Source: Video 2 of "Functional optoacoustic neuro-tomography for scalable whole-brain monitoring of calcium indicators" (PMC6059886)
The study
The authors build an imaging system that detects ultrasound generated by tissue absorbing laser pulses (optoacoustics), and test it on a genetically encoded calcium indicator in zebrafish larvae and isolated adult brains.

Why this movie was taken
It is the test in immobilized larvae. A 6-day-old HuC:GCaMP5G larva, with the calcium sensor in a large fraction of neurons, is treated with a muscle relaxant, embedded in agarose and exposed to the neurostimulant pentylenetetrazole (PTZ), applied by syringe pump near the posterior end. Top left: planar epifluorescence (green). Bottom left: simultaneous 3D optoacoustic reconstruction (absorption, orange-hot scale). Both use 488 nm excitation. The dotted circle marks the eyes. Right: fluorescence (green) and absorption (dark) changes, normalized to unity, plotted over time for the blue box (nearer the tail tip) and red box (nearer the head). Recorded at 25 frames per second; printed clock 24 to 56 s. Scale bar 500 µm.

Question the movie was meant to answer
How do the fluorescence and optoacoustic signals behave along the larva after the stimulant, and how do they compare?

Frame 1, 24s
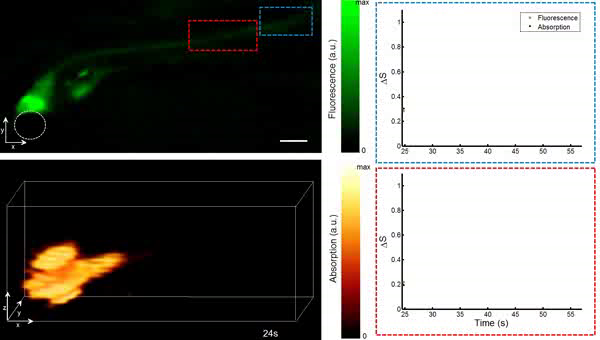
The system is the central nervous system of a 6-day-old zebrafish larva, a brain continuous with a spinal cord running down to the tail. The HuC promoter drives GCaMP5G in many of its neurons. When a neuron fires, calcium enters through voltage-gated channels and binds the sensor's calmodulin domain, so the sensor absorbs more 488 nm light and fluoresces more. The same event should therefore raise both fluorescence and the ultrasound produced by absorption. Inhibition through GABA-A receptors, alongside glycine in the cord, normally restrains this firing. PTZ blocks GABA-A receptors, so excitation can spread as seizure-like activity, while the muscle relaxant limits movement that could mimic a signal.

The posterior cord may already be starting to respond, though one frame cannot establish it. Sensor fluorescence is strongest in the brain beside the eyes, where neurons are densely packed. The thin spinal cord is dim through the trunk but slightly brighter where the two measured regions meet, and the traces begin near 0.3 toward the tail tip and 0.2 nearer the head rather than at zero. The ventral patch behind the head is probably gut or yolk autofluorescence rather than neurons. Absorption is concentrated in the head and front trunk, probably with a large contribution from eye and skin melanin, and the posterior cord is not visible above it.

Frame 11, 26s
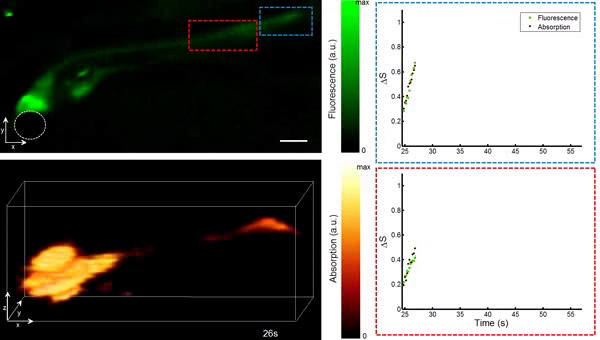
Neurons of the posterior spinal cord are loading with calcium, starting near the end where PTZ is applied. Sensor absorption appears near the tail tip, strengthens, and extends headward, with a faint, patchy stretch emerging farther forward by 26 s. Fluorescence brightens along the same cord, while head absorption barely changes. The traces climb from about 0.3 to 0.67 near the tail tip and from 0.2 to 0.4–0.5 nearer the head. Because both rise from their first points, the cord was probably already responding at 24 s. The apparent headward spread may partly reflect weaker anterior signal crossing the display threshold later.

A climb lasting two seconds is far slower than impulse conduction. It probably reflects PTZ reaching and disinhibiting more neurons, and repeated firing summing calcium. Fluorescence and absorption rise nearly together, as expected if both report calcium-bound GCaMP5G; a change in blood or pigment alone would not readily produce matching fluorescence.

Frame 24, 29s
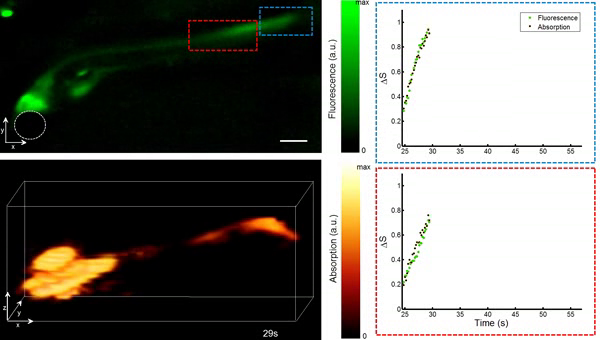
Calcium keeps building in posterior cord neurons, and the loaded zone is extending headward. Its leading edge in sensor fluorescence advances about 0.6 mm in 2.4 s, through much of the segment nearer the head. The tail-tip segment is nearing its maximum, with a trace of about 0.93 whose climb is flattening; the more anterior trace rises almost steadily to 0.72–0.76. If each trace is scaled to its own peak, this lag does not depend on the display threshold, which strengthens the case for a tail-first response. Absorption also fills in along the cord between the two regions, while the head barely changes and a mid-trunk gap persists.

PTZ carried headward from its source would fit this order, though molecular diffusion alone would need minutes to cover such distances, so bulk flow or recruitment through spinal circuits is more likely. The tail-tip slowing may mean that calcium entry and extrusion are approaching balance, or that GCaMP5G is nearing saturation.

In the anterior region, absorption runs slightly ahead of fluorescence, then the two converge; planar and volumetric sampling may differ there, so this need not be a biological delay.

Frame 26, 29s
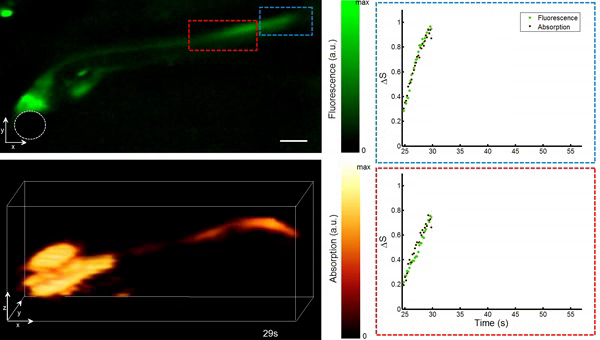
Posterior cord neurons remain heavily calcium-loaded, but the interval, about half a second, is too short to show a new phase. Sensor fluorescence edges up to about 0.96 near the tail tip and holds near 0.75 farther forward, so the tail-tip segment still leads.

Absorption departs from fluorescence only at the last point, falling to about 0.87 and 0.66. Calcium leaving neurons should lower both signals, and the two segments, at different stages of their rise, would be unlikely to drop together. The head and cord also change outline in the absorption volume at that moment, so a slight movement of the larva or a fluctuation in optoacoustic detection is more likely than recovery of inhibition.

For the same reason, the faint mid-trunk stretch, which dims and then reappears smoother and closer to the tail segment, is not yet evidence that activity has advanced headward. A sustained fall in both signals would be needed to show calcium clearance.

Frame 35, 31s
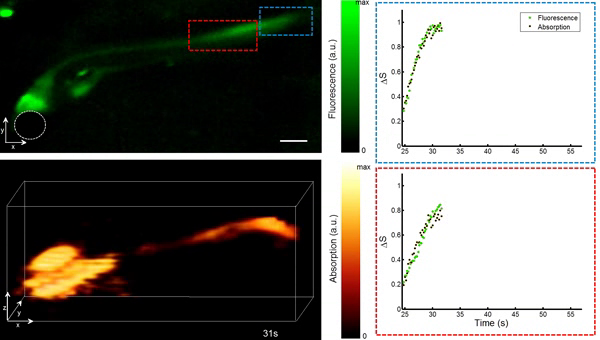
Calcium loading is moving headward through the cord, and the tail-tip trace's plateau averages over part of that movement. In the terminal stretch sensor fluorescence is already past its crest and falls by roughly a tenth, while just headward it still brightens slightly, so the region as a whole levels off at about 0.95–0.98. Nearer the head, fluorescence climbs from roughly 0.75 to 0.84, and the leading edge advances about 0.2–0.4 mm to that region's headward border. Because GCaMP5G generally releases calcium within about a second, a signal held this long probably means continued firing, with calcium entry matching extrusion; sensor saturation could look the same.

Tail-tip absorption returns to about 0.93–0.99, alongside fluorescence, so its earlier dip was not the start of recovery. Nearer the head, absorption scatters around 0.67–0.80 and now falls below fluorescence, having previously run ahead. That reversal argues against a fixed biological delay; noise or the different depths sampled are more likely.

Absorption also fills in near the headward border. The fainter stretch farther forward flickers along with the head and has no fluorescence counterpart, so it is poor evidence of activity there. Head absorption shows no sustained rise.

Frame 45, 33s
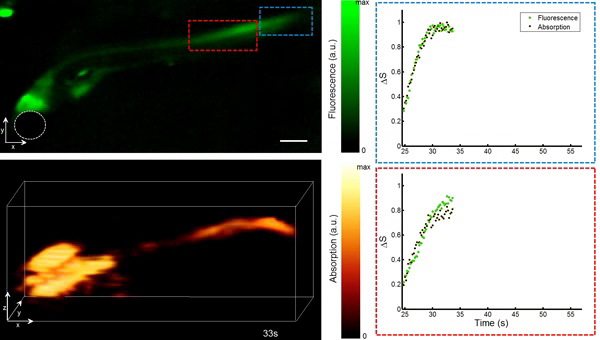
The calcium front has passed just beyond the headward border of the region nearer the head, while neurons at the tail tip have stopped gaining calcium. Within the near-head region, fluorescence has almost stopped rising in the tailward half but grows by about a fifth in the headward half, carrying the average from about 0.84 to 0.87–0.91. Tail-tip fluorescence eases from near 0.97 to 0.93–0.95, with the largest loss in its terminal stretch. Calcium extrusion may be starting to outpace entry there, perhaps as firing weakens, but tail-tip absorption still scatters between about 0.93 and 1.0, so clearance is not established.

Nearer the head, absorption also creeps up, to about 0.75–0.81, but stays roughly 0.1 below fluorescence. The gap now persists across many points, so random noise alone is a weaker explanation. Sensor photophysics alone also fits poorly, because the same GCaMP5G gives closely matching signals at the tail tip. Different sampled tissue or separate normalization of each signal is more likely.

Farther forward, mid-trunk absorption remains faint and patchy, mid-trunk fluorescence is still near its starting level, and head absorption shows no sustained increase.

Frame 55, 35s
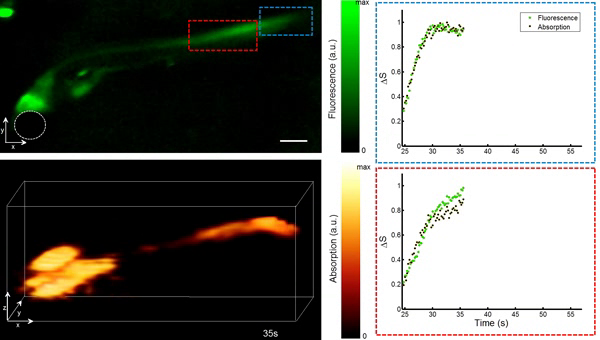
Neurons nearer the head are still gaining calcium, and loading has begun in the trunk cord just ahead of them, while tail-tip fluorescence eases further. The near-head trace climbs from about 0.87–0.91 to 0.98, and absorption follows from roughly 0.75–0.81 to 0.85–0.90. Because both signals rise, more calcium-bound sensor is the likeliest cause. Most of the gain is in the headward half and in the cord just beyond the measured border, where fluorescence rises by about a quarter; the tailward half changes little. Neurons are therefore joining in sequence along the cord, whether as PTZ is carried headward or as local circuits recruit their neighbours.

Tail-tip fluorescence slips to about 0.90 while absorption holds near 0.92–0.97. A fall in one signal alone is not enough to show calcium clearance, so sustained firing or sensor saturation remains possible there.

The anterior fluorescence–absorption gap remains near 0.1, consistent with a sampling or normalization offset. Mid-trunk and head absorption only flicker, giving no evidence of spread to the brain.

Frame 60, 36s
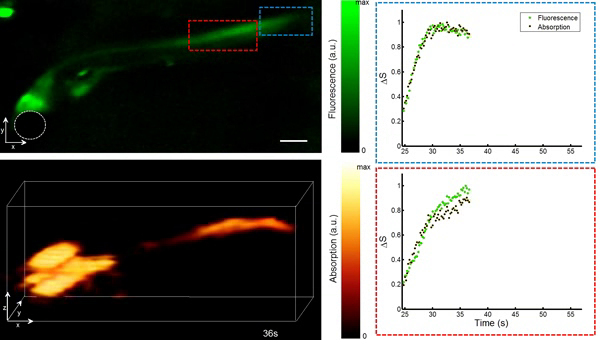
The region nearer the head reaches a crest only as an average: calcium has peaked in its tailward neurons and is still rising in its headward neurons. Anterior fluorescence touches 1.0 near 36 s, then settles around 0.95–0.97, because the tailward half has stopped brightening while the headward half and the trunk cord just beyond it continue to gain. Absorption in the region levels off near 0.87–0.90. The crest therefore marks the loading front passing through the measured region rather than a common endpoint for its neurons, and the lag behind the broad tail-tip plateau cannot be given a precise value.

The fluorescence edge has slowed to about 0.1 mm/s since 29 s. That pace is far below impulse conduction, yet too fast for PTZ spreading by molecular diffusion alone over this distance. Drug carried by the syringe-pump flow and slow recruitment through the cord remain the main alternatives.

Tail-tip fluorescence slips to 0.88–0.91 and absorption to roughly 0.91–0.93. Calcium extrusion may be starting to outpace entry, but the fall barely exceeds the scatter. Mid-trunk and head absorption still only flicker.

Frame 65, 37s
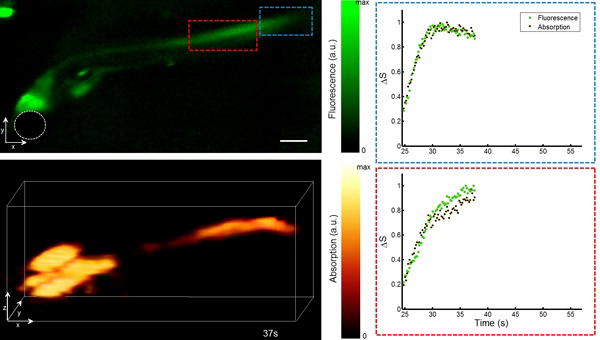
Calcium is being redistributed along the cord even though the near-head trace looks flat: neurons at that region's headward side and just beyond it keep loading, while those at its tailward side are just starting to ease. The near-head average holds at 0.95–1.0 because these changes nearly cancel. Fluorescence in the trunk cord just ahead of the region rises by about a tenth in this one second, so the front is still travelling headward. Anterior absorption also holds, at about 0.86–0.94.

Tail-tip fluorescence is now about 0.87–0.91, down from roughly 0.97 near 32 s, and absorption has eased less, to about 0.90–0.94. Since the cord farther forward is brightening meanwhile, a shared drop in illumination is unlikely, although local bleaching or a small tilt of the tail could contribute. If firing had stopped, GCaMP5G would probably dim much faster, so slightly weaker but continuing activity is my best guess.

Mid-trunk absorption flickers without advancing, and the head shows no sustained increase.

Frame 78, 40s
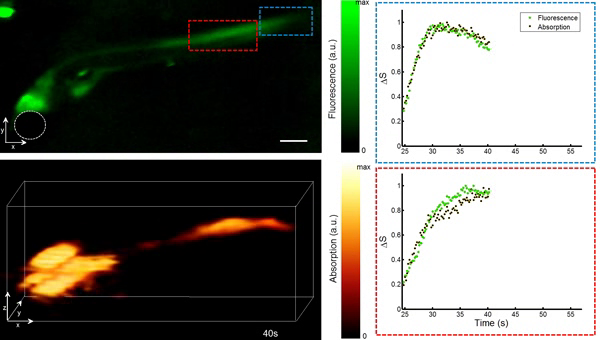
Tail-tip neurons are now clearly losing calcium while those farther headward are still gaining it, so the whole loaded zone has shifted toward the head. Tail-tip fluorescence falls from about 0.88 to 0.78–0.80 and absorption from roughly 0.90 to 0.82–0.84, beyond the scatter, and the strongest cord absorption moves from the tail segment into the near-head region. The near-head average stays at 0.93–0.95 because its headward half brightens as its tailward half eases, and the fluorescence edge has reached about 0.6 mm beyond that region.

The agreement between signals supports less calcium-bound sensor at the tip. Brain fluorescence stays steady, which argues against general bleaching. A decline over several seconds is slower than GCaMP5G's own decay, so firing is probably weakening gradually, perhaps through depolarization block or synaptic fatigue, though a regional average also smooths a fall that passes from cell to cell.

The edge has slowed to roughly 0.05 mm/s. Light-evoked seizures in another zebrafish line, lacking a glial glutamate transporter, move at about 0.04 mm/s (PMC9514119), so slow tissue recruitment is plausible without drug transport.

Near-head absorption rises to about 0.91–0.97, nearly closing the gap and arguing against a fixed offset. No sustained head increase is seen.

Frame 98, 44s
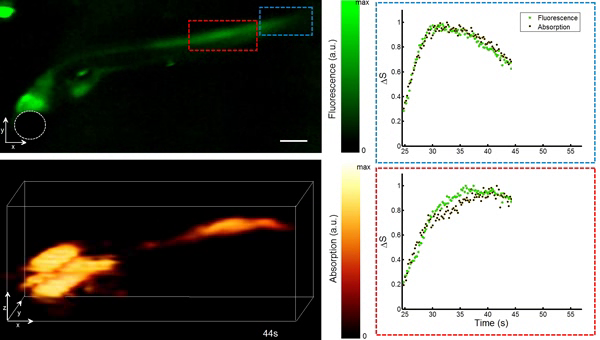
The fall in calcium is now following the rise headward along the cord. Tail-tip fluorescence and absorption fall together from about 0.80 to 0.64–0.68. In the region nearer the head, neurons in the tailward half lose roughly a fifth of their signal while those in the headward half still gain, so the average eases only from about 0.94 to 0.88–0.90. The brightest stretch of cord fluorescence moves headward by about 0.3 mm, a change in strength along the cord as well as in timing. Trunk neurons farther forward join, and the leading edge reaches about 0.7 mm beyond the measured region.

The tip's steady decline is slower than the decay expected of GCaMP5G after firing stops, favoring a gradual loss of drive. PTZ carried past or diluted by flow could explain why rise and fall share the same order; synaptic fatigue or depolarization block in the earliest-recruited neurons could too. Bleaching is a poor explanation, because brain fluorescence is steady while the trunk cord brightens.

Absorption nearer the head peaks near 42 s, several seconds after fluorescence crested, then scatters down to about 0.83–0.92. Mid-trunk absorption stays faint, without sustained spread to the head.

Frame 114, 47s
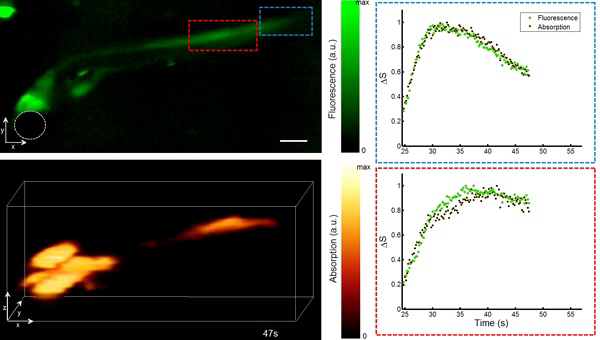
Tail-tip neurons go on losing calcium, perhaps a little more slowly, while loading continues to spread into the trunk cord. Tail-tip fluorescence and absorption fall together from about 0.66 to 0.58–0.60, and the absorbing cord shortens and dims at the tip. As calcium drops, pumps and exchangers have less to extrude, so a slower decline would be expected, but residual firing could also sustain it. The tip remains well above its first recorded value near 0.3, so recovery is incomplete.

Nearer the head, average fluorescence slips only to about 0.86–0.89 and absorption scatters between roughly 0.79 and 0.93. This near-plateau again combines opposite changes: the tailward half dims by about a tenth while the headward half brightens. The tail-first order of recovery therefore holds inside this region too, and uniform bleaching cannot produce it.

About 0.8 mm beyond the region, trunk fluorescence rises by roughly 40% over its level at 44 s, so the front is still advancing there. Absorption at that level shows no matching steady rise, perhaps because the weaker signal lies near its detection floor. Head absorption fluctuates without a sustained increase.

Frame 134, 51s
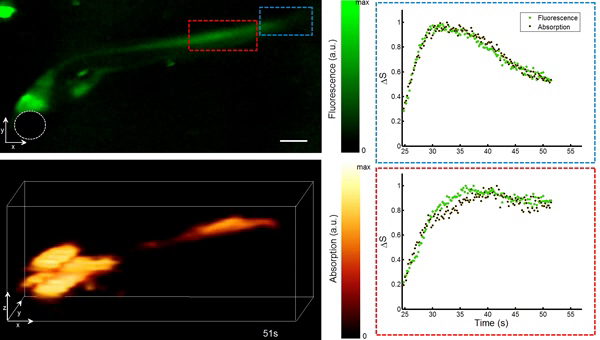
Tail-tip neurons are still losing calcium, but more slowly, while the loaded zone keeps extending into the trunk. Tail-tip fluorescence and absorption slip together from about 0.58–0.60 to 0.52–0.54, roughly half the rate seen between 40 and 44 s, so the slowing I only suspected at 47 s is now clear. Weaker firing under residual PTZ may be partly balancing extrusion; a slow return to baseline would look similar this early.

Nearer the head, average fluorescence stays at 0.86–0.88 and absorption scatters around 0.80–0.89 without a trend. The headward half is still gaining calcium and the tailward half still easing slightly, so the flat trace does not mean that these neurons are in a common steady state. The fluorescence edge has reached about 1 mm beyond the region, but it now moves at only about 0.03 mm/s.

The fainter mid-trunk absorption brightens and fades together with the head's outline, pointing to volume-wide optoacoustic fluctuation. The headward advance therefore rests on fluorescence, which brightens steadily there, and spread to the brain is not seen in either signal.

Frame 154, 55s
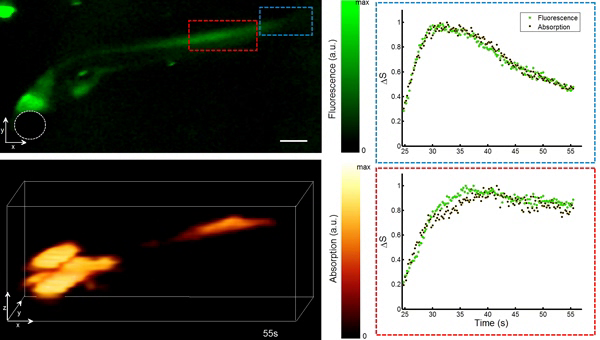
Tail-tip neurons are still clearing calcium, while the loading front in the trunk has almost stopped. Tail-tip fluorescence and absorption fall together from about 0.53 to 0.46–0.47, at much the same pace as over the previous few seconds, so the tip is not visibly settling at a raised level. With GCaMP5G's faster decay, this slow fall still points to firing that weakens gradually; at 55 s the tip remains above its first recorded value near 0.3.

Nearer the head, average fluorescence drifts to about 0.84–0.87 and absorption to roughly 0.76–0.84. The headward half gains only a few percent and the tailward half loses a few percent, so the region's calcium pattern is close to steady. The fluorescence edge lies just over 1 mm beyond the region, having moved less than 0.1 mm in four seconds. A front that slows this much suggests that its drive, whether drug supply or recruitment of new neurons, is running down.

Both methods report the tip rising and falling first, but their agreement is closer at the tip. Head absorption fluctuates without a sustained rise.

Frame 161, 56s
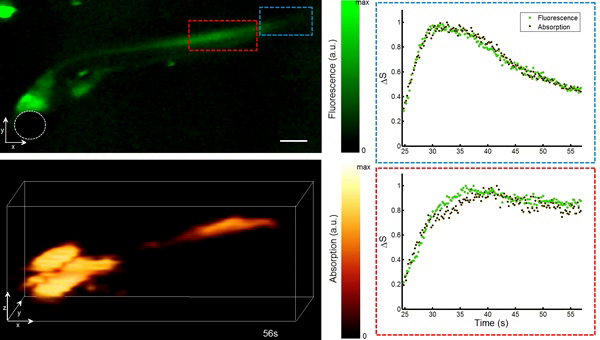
Cord neurons enter no new phase in this last second or so: those at the tail tip remain partly calcium-loaded at about 0.44–0.46, while the region nearer the head stays high, with fluorescence near 0.84–0.88 and absorption near 0.78–0.83. Trunk fluorescence stays raised to about 1.1 mm headward of that region.

The recording therefore ends before either measured region recovers, with the tip still above its first value near 0.3. Continued, weakened firing under residual PTZ is probable, but washout, synaptic fatigue and depolarization block cannot be separated without electrical recording or a drug-free control.

Fluorescence and absorption share the tip's rise and fall closely, and the broader anterior response more loosely, supporting calcium-bound GCaMP5G as their common source. The brain shows no sustained increase in either signal. Modest brain activity cannot be excluded, because strong head absorption, probably from melanin, could hide it, the brightest part of the brain is at the top of the fluorescence display, and no head trace was plotted.

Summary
HuC-driven GCaMP5G reports calcium in the larva's neurons: calcium-bound sensor absorbs more 488 nm light and fluoresces more. PTZ blocks GABA-A receptors, so neurons held in check by inhibition can fire repeatedly and accumulate calcium.

At 24 s the brain dominates fluorescence, and head absorption, probably largely melanin, dominates the optoacoustic volume. A slow wave of calcium loading then travels headward along the cord. The tail-tip trace rises from about 0.3 to a plateau near 0.95–1.0 at 30–33 s, and the terminal stretch itself crests near 28 s. The region nearer the head starts near 0.2 and crests, as an average, around 36 s in fluorescence and 42 s in absorption. The fluorescence edge moves on into the trunk, reaching about 1.1 mm beyond that region by 56 s while slowing from roughly 0.2 to 0.03 mm/s. Decline follows the same order: the tip drops to about 0.45, the tailward half of the near-head region dims, and its headward half gains almost to the end, which keeps the average near 0.8–0.87. These changes are slower than GCaMP5G's own kinetics, so sequentially recruited, then gradually weakening, firing is probable. Neither region recovers fully, and no sustained increase is visible in the brain.

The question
The movie answers this largely. Both signals show a faster rise and earlier decline at the tail tip than nearer the head. The 31 s frame shows the tip near its plateau while the anterior region is still climbing; 36 s shows the anterior crest; 44, 47 and 56 s show the tip falling while raised fluorescence extends into the trunk. Fluorescence and absorption match closely at the tip. Nearer the head they share the overall course, but absorption lies roughly 0.1 below fluorescence from about 31 to 36 s and peaks later. Both show the strongest cord signal moving headward, but the farther advance through the trunk is clear only in fluorescence. Normalization prevents comparison of absolute amplitudes. One larva, no drug-free control and no head trace leave PTZ dependence and modest brain activity unresolved.

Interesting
First, the headward wave is slow and decelerates, from about 5.5 mm per minute at 29–35 s to under 2 by the end. Cortical spreading depolarization moves at 2–9 mm per minute (PMC5602748), and light-evoked seizures in glutamate-transporter mutant larvae at about 40 µm/s (PMC9514119), so ionic or glutamate-driven recruitment is plausible; PTZ carried by flow fits too. PTZ seizures in the zebrafish brain instead run anterior to posterior (PMC6424556), which suggests that local delivery sets the direction here. The movement is clear; its cause is uncertain. A tracer dye in the PTZ, delivery at mid-trunk, and extracellular potassium or field recordings would separate these.

Second, the near-head region's long plateau hides opposite changes, with its tailward neurons fading while its headward neurons load. Confidence is high. Traces from narrower segments would show each neuron group's true duration.

Third, the tip is already responding when the clip begins, and its rise is fast for a drug crossing agarose and tissue. Flow or chemical irritation might excite sensory neurons before disinhibition does. This is speculative, especially as stimulus onset is not shown. Vehicle injection with a tracer dye, and cell-type-specific GCaMP, would test it.

